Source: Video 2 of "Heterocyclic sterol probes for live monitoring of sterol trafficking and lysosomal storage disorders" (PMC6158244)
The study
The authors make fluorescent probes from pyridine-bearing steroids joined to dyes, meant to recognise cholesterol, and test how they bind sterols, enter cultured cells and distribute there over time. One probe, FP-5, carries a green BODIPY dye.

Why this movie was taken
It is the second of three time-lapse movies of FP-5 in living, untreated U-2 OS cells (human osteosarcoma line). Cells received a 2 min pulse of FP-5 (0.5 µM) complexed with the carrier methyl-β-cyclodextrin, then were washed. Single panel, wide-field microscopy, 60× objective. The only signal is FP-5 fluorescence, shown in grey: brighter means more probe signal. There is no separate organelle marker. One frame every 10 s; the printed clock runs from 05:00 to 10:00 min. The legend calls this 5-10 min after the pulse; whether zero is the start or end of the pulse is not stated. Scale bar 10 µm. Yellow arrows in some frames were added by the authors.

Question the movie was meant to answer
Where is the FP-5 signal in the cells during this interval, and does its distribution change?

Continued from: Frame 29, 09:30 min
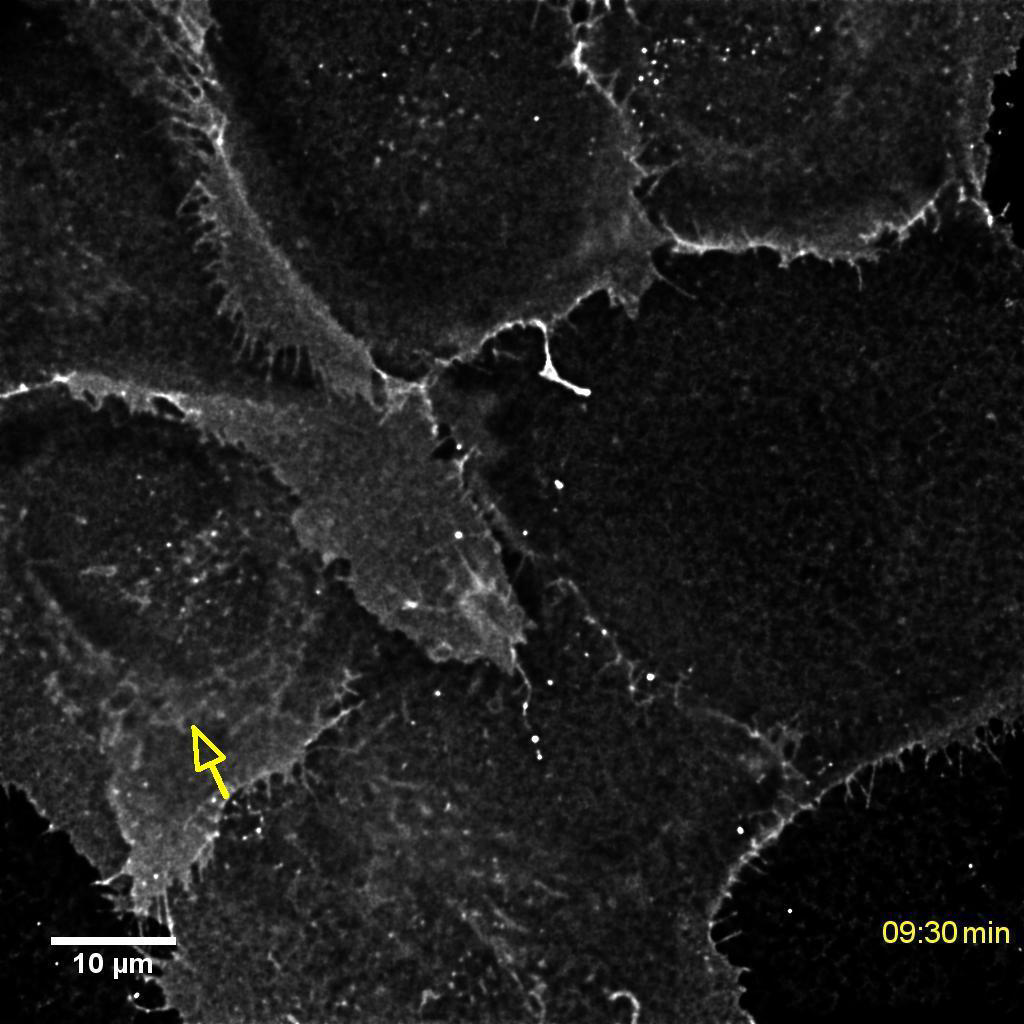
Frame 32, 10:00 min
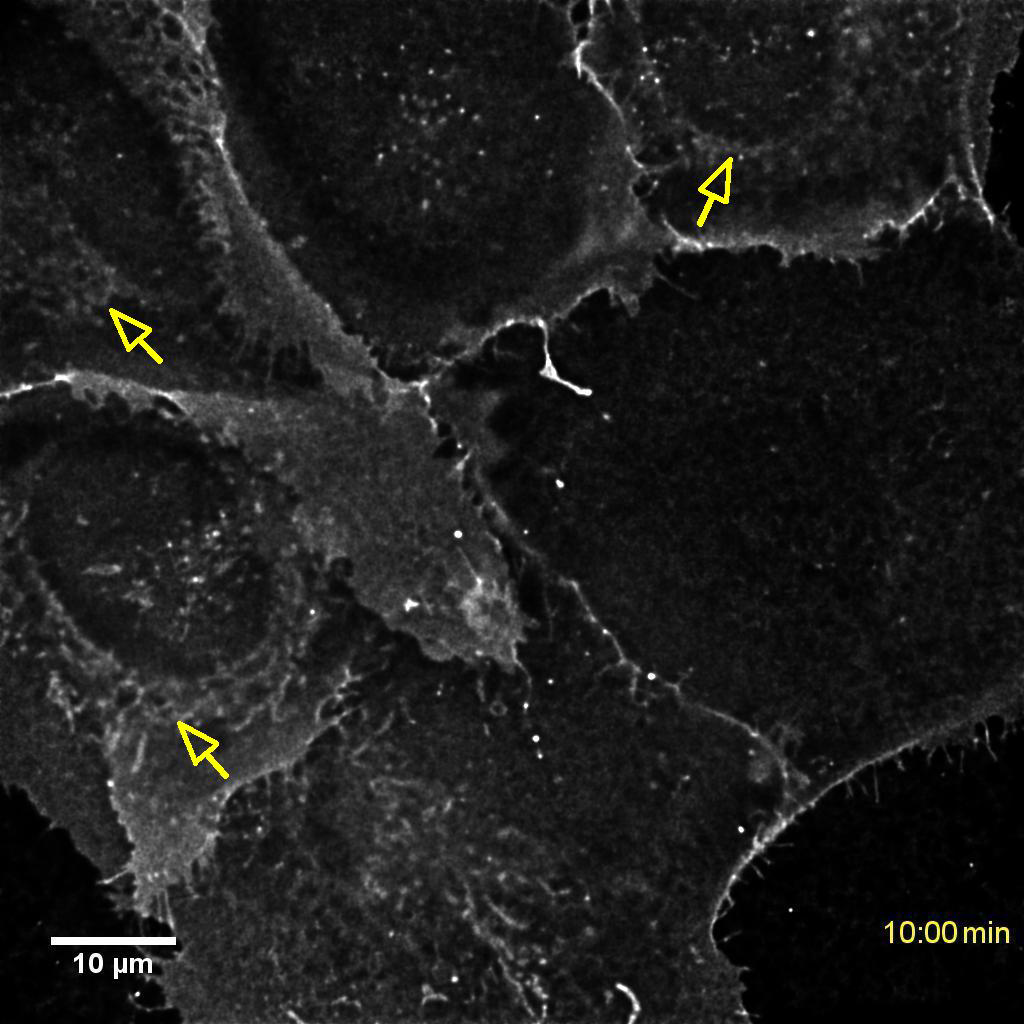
FP-5 now labels internal membranes in several cells as well as the surface. In the lower-left cell the mesh sharpens from 09:40 into short tubules, loops and a few rods 2-3 µm long, and by 10:00 these curve around a dark oval, probably the nucleus, with the endosome-like puncta apparently above or below it. The lower cell fills with bright worm-like segments. Fainter reticular signal is present in the upper-left and upper-right cells, where the authors add arrows; in the upper-right it also curves around a dark oval, while the cytoplasm between that arc and the cell border has hardly brightened.

The authors read the arrowed signal as ER, and in later work on this same probe it overlapped strongly with an ER dye and partly with a mitochondrial dye soon after loading [PMC9012876]. The lacy mesh suits ER and the separate rods and worms suit mitochondria, but without a marker here I cannot assign them.

The dots outside the lower-left cell are down to less than half their starting brightness as the network sharpens, so a focus shift into the cells probably exaggerates how suddenly it emerges. Borders and lamellae remain bright, so much of FP-5 is still at the plasma membrane.

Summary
These U-2 OS cells take a cyclodextrin-delivered sterol probe into the plasma membrane and then slowly share it with internal membranes. At 05:00 FP-5 mostly outlines cell borders, fibres and the flat cell surface, with a few moving puncta that are probably endosomes. Internal signal then builds unevenly: haze and specks rise in the lower cell by 06:20, puncta roughly double in the lower-left cell over the movie and in the upper-middle cell mainly between 07:00 and 08:10, and faint streaks appear in the lower cell by 07:40. From about 08:00 a mottled band forms in the lower-left cell; it is a lacy arc by 08:40 and by 10:00 a network of tubules, loops and rods around a dark oval, probably the nucleus. Similar, fainter arcs appear in the upper-right and upper-left cells, and worm-like segments fill the lower cell.

Meanwhile the lower-left cell's narrow end draws back while its fibres stay anchored, probably by cortical contraction. Dots outside that cell keep their brightness until 07:40 and then dim unevenly to under half, so the focal plane probably rose late and exaggerates the final sharpening. Much FP-5 remains at the surface.

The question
FP-5 lies mainly in the plasma membrane throughout, with a growing punctate pool and, from about 08:00, a tubular or reticular one. Its distribution does change. Part of that change is unlikely to be focus: internal signal had already risen by 07:40, while the outside dots were steady, and at 09:00, when those dots were again nearly as bright as at the start, the arc and streaks were clearer than at 07:40. The authors mark the network as ER, and their later work with the same probe found strong overlap with an ER dye and some with a mitochondrial dye soon after loading [PMC9012876]. This movie has no marker, so it cannot separate ER from mitochondria or tubular endosomes, nor say by which route FP-5 entered. Without a focal series it also cannot say how much FP-5 moved inward.

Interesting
First, the cells differ: the lower and lower-left cells show strong internal labelling by 10:00, while the large cell on the right shows only a few faint flecks and no gain in puncta. Sterol transfer might vary between cells, but thickness and focus could explain this (low confidence). Repeat with z-stacks and compare internal with surface signal per cell.

Second, the internal structures include short, separate rods and worm-like segments in the lower and lower-left cells, besides the mesh. These could be mitochondria, drawing in a positively charged probe, or receiving it from the ER (moderate confidence, given the partial mitochondrial overlap in PMC9012876). Test with mitochondrial and ER markers, by collapsing the mitochondrial potential, and with a charged BODIPY control lacking the sterol.

Third, dots outside the lower-left cell keep their arrangement and fine threads while its margin moves, so they are probably probe-bearing membrane left on the substrate or neighbour (moderate confidence). Macrophages leave cholesterol-rich pieces of plasma membrane behind in this way as filopodia and lamellipodia retract [PMC6750930]; whether these cells do so is untested. Test with a membrane-anchored fluorescent protein in one cell of a mixed culture, and surface-focused imaging.

